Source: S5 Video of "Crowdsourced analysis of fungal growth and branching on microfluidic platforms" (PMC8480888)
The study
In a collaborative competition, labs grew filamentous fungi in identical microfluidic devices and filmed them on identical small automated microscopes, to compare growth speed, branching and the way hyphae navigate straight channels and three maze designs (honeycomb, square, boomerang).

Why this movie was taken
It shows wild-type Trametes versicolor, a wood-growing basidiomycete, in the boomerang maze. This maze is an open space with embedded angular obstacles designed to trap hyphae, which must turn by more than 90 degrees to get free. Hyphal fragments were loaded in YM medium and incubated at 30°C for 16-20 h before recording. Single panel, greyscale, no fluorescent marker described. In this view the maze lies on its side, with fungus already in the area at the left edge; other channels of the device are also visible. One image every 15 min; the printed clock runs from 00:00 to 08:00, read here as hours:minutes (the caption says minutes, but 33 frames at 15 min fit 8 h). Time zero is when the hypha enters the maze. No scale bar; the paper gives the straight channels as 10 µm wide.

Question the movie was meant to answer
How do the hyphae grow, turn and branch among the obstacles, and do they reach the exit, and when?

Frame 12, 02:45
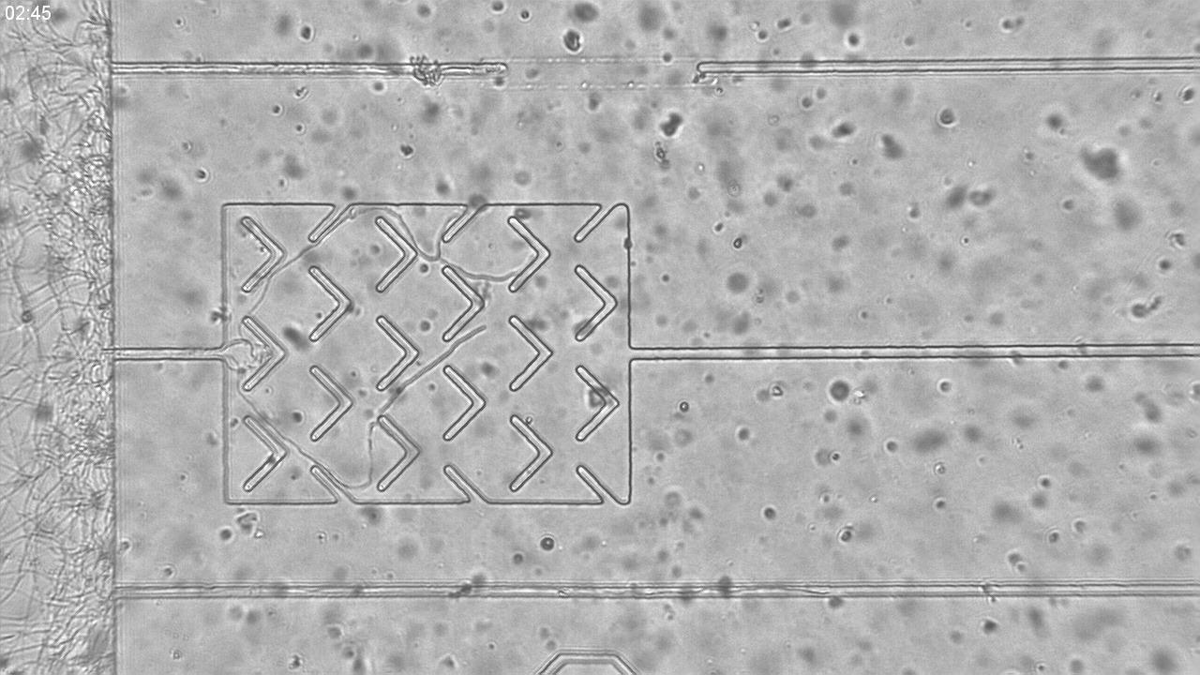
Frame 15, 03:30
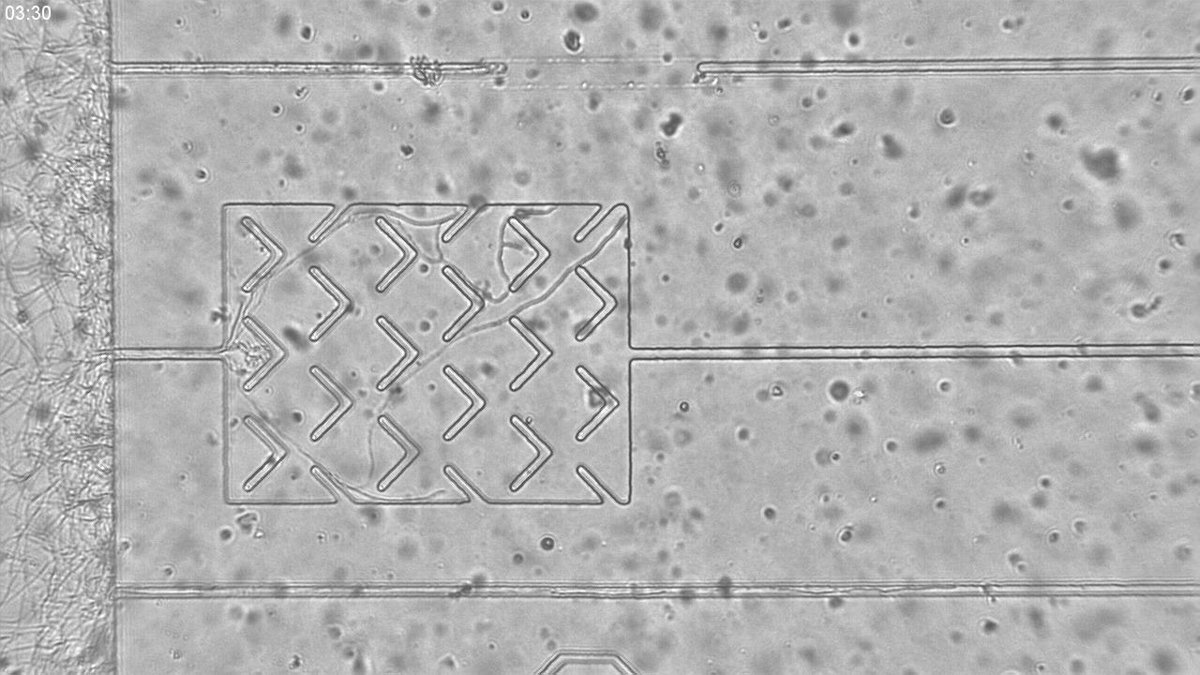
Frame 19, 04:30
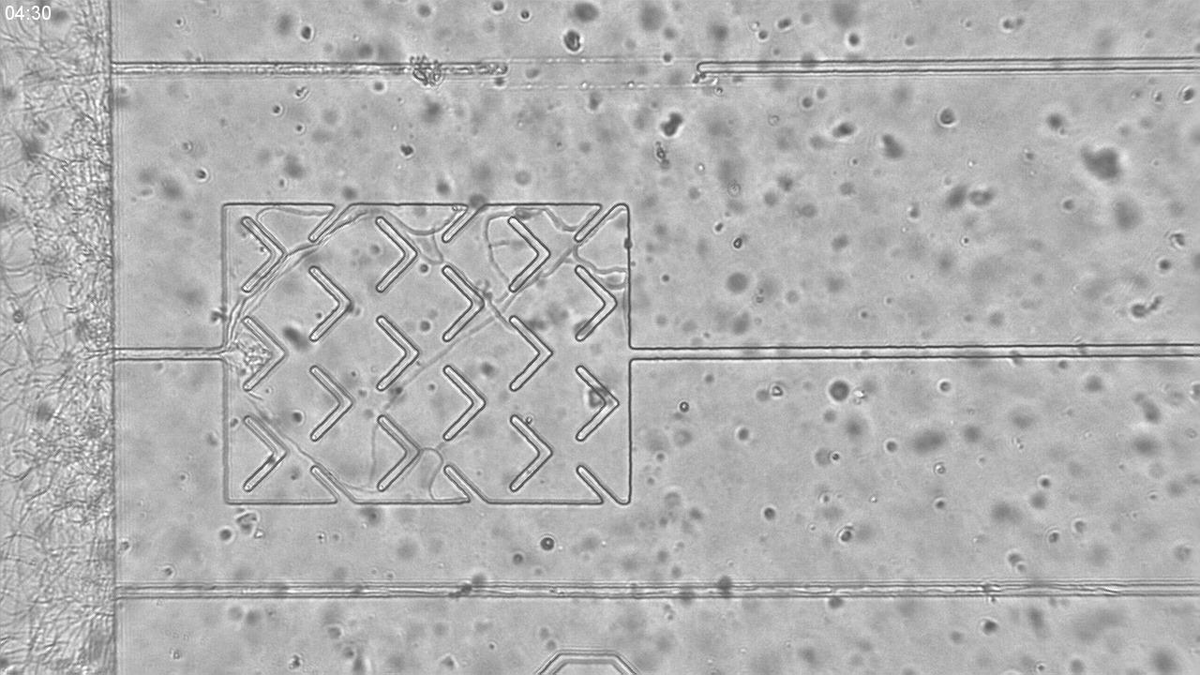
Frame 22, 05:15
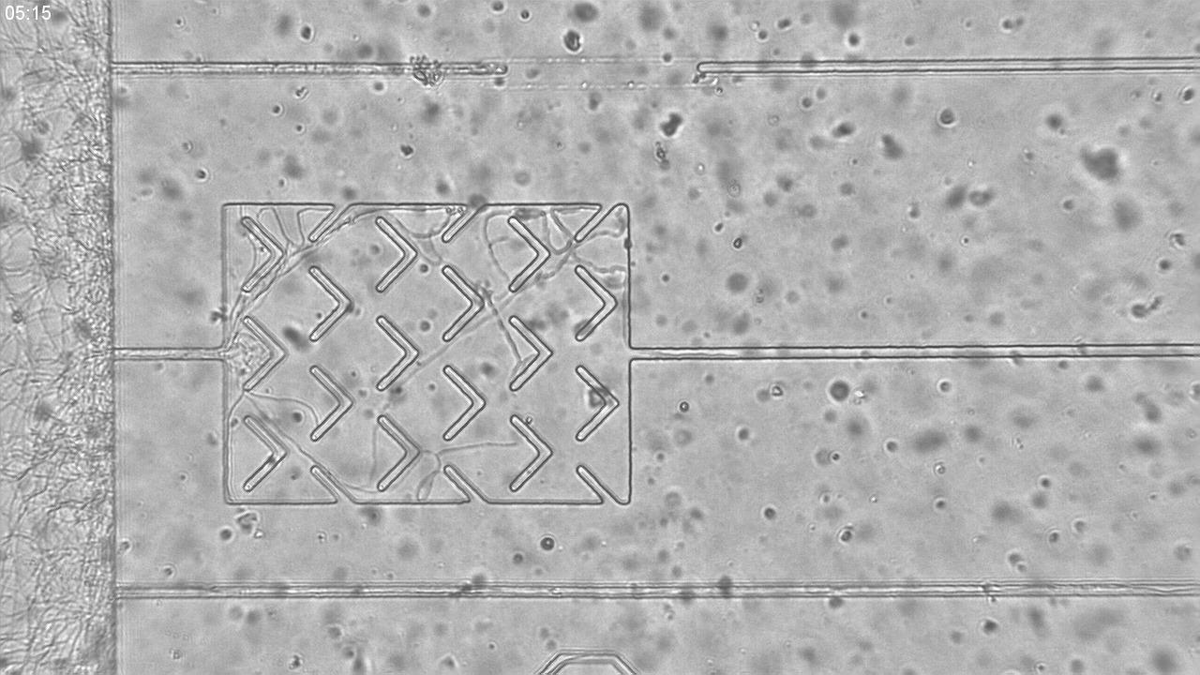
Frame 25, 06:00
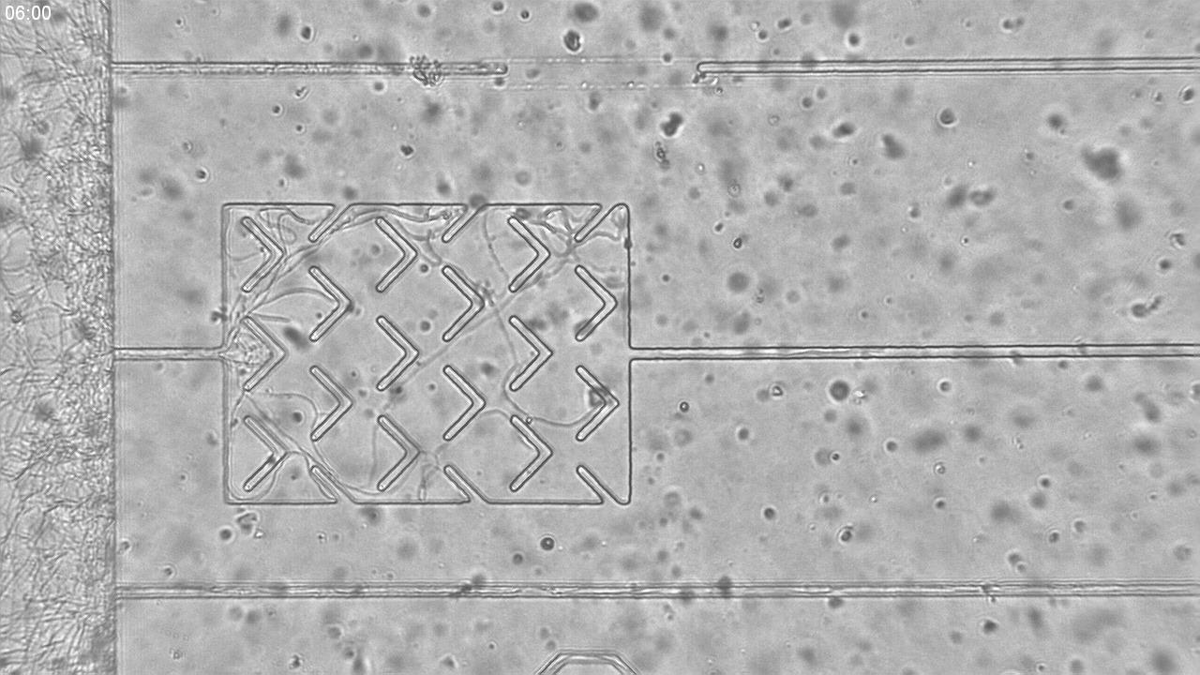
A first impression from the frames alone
New tips repeatedly arise from the bend of a buckled hypha, apparently on its outer side, while the blocked limb stays attached. Seen: forks with both limbs visible at about 02:15 (two places), 03:15, 04:15, 05:15 and 07:00. In the clearest cases the new tip points outward from the convex side of the bend into open space, usually within one or two frames of the buckle being visible. Known: plant lateral roots preferentially form on the outer side of bends. Inference: bending could stretch the wall or redistribute vesicles and so set the branch site. A stalled apex would then mechanically choose its own escape site. Convexity is clear in only some cases, and an open outer side also makes such branches easier to see.

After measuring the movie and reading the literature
Trapped fungal threads branch outward at their bends
In one movie of a wood-rotting fungus, nine of nine new tips scored on trapped, folded threads came out of the outer side of the fold, but four other threads folded about as tightly and did not branch there, so folding alone does not explain it.

The cause of these branches cannot be tested in this movie, and four hyphae speak against bending as a sufficient cause. The observation itself holds.

Trametes versicolor hyphae in the boomerang maze run into blind corners, keep extending and fold. At each time the first reader listed there is a Y in which the old limb still runs to the obstacle and a new one leaves the bend: seven clear cases and two weaker ones, on eight parents in one movie. Drift is negligible. In the clearest case, at 02:15, the new tip is a nub on the outside of the kink.

On traced centrelines the branch pointed to the convex side in 9 of 9, and eight sites lay within 6 px of a curvature peak. Site curvature exceeded a random site only modestly: p = 0.08-0.26 singly, 0.012 combined. Sites were picked by eye, several parents are related, and at a wide-angled fork each limb lies on the convex side of the other two, so 9 of 9 is partly automatic. It is not wholly so: in C, D, E, K and G the bend was visible before the branch.

Against bending as trigger, hypha I looped for about 1 h 45 min without a visible branch, and J, K2 and L, followed more briefly, bent about as sharply without branching there; the tightest bend measured is among these. They had also met obstacles, so collision alone is not sufficient either. One difference is that the old limb grew little after branching in A, B and C (3 of 3 measured), while I went from 88 to 217 px in 75 min. Arrest of the trapped apex as the trigger is my inference.

I also asked whether the branch marks the wall that was the tip at the collision. It agrees usefully in A, B and K (3 of 7), is uninformative in D, E and H, and fails in C by about 25 px. At 15 min per frame and without a chance level, this is a lead only.

The source paper counts branches but, in the text and Figs 3, 4, 5 and 7, does not describe this; its T. versicolor boomerang panel stops at 30 min. Branching behind blocked tips and buckling at corners are reported in another polypore, and total blockage is a known trigger in Neurospora. What may be new is only the outer-side placement, not found in the passages read and not replicated: three other movies were unsuitable.

A decisive test: 10-30 s imaging of blocked hyphae kept straight against unblocked hyphae bent by flow.

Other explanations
1. Bending sets the site and side (wall stretch or vesicle pile-up; the first reader's reading). For: 9 of 9 outward; combined p = 0.012; bend seen first in C, D, E, K and G. Against: no single p below 0.08; four hyphae bent about as tightly without branching there, including the tightest bend measured; the bend is confounded with distance behind a blocked tip. About 20%, more likely as a bias on side than as a trigger.
2. Fork geometry and visibility. For: where three limbs meet at wide angles each points to the convex side of the other two, so 9 of 9 is partly automatic; an outer branch has open space and is easier to see. Against: where the bend came first, geometry does not force the side. About 15% as the whole story, and part of any account.
3. Branch first, kink second. For: possibly H; A and B unresolved. Against: C, D, E, K, G. About 5%.
4. Crossing hyphae or artefact. Rejected for A, B, C, E, H and K, where one attached Y persists; not excluded for G and M.

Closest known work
Nearest, passages read: PMC12109565. Pycnoporus cinnabarinus, another polypore, shows collision-induced branching and almost never branches at the tip but several hyphal diameters behind it; corner blockage leads to 'obligated branching, buckling, and even cessation of growth'. Same: blocked apex, buckling, branch behind the tip. Left as new: only the side of the bend and the position relative to curvature, in T. versicolor; its figures and movies were not opened, so the side may be visible there.
PMC6613077, passages read: N. crassa branches when an obstacle totally blocks growth; wall bulging precedes a daughter Spitzenkörper. No branch side on buckled shafts in those passages.
PMC10964749, passages read: trapped Rhizophagus hypha bends, arrests, retracts cytoplasm and later branches; others keep growing and bend away from the obstacle. No convex-side claim in those passages.
PMC8163874, passages read: litter basidiomycetes; cites P. cinnabarinus folding in bundles at sharp corners.
PMC11563782, abstract only: hyphal bending stiffness.
One search on bending and new tips in tip-growing cells gave no match. The lateral-root analogy is the first reader's and was not checked.

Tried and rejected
Fixed distance behind the blocked tip: not supported, 18-85 px. Bending as sufficient trigger: against it, four hyphae (I, J, K2, L). Collision as sufficient trigger: against it, the same four. Branch site equals collision-time tip: first counted as 6 of 7, cut to 3 of 7 on recheck because D's error is large, E is only bracketed and H was compared with its own fork; C is against. Replication: geometry or resolution unsuitable in three movies. Not done: blind census of all branches; crowded first row and late frames are not traceable; a nub at a knot on hypha D's shaft (frame 16) and a late second branch near bend E (frame 31) were seen but not scored.

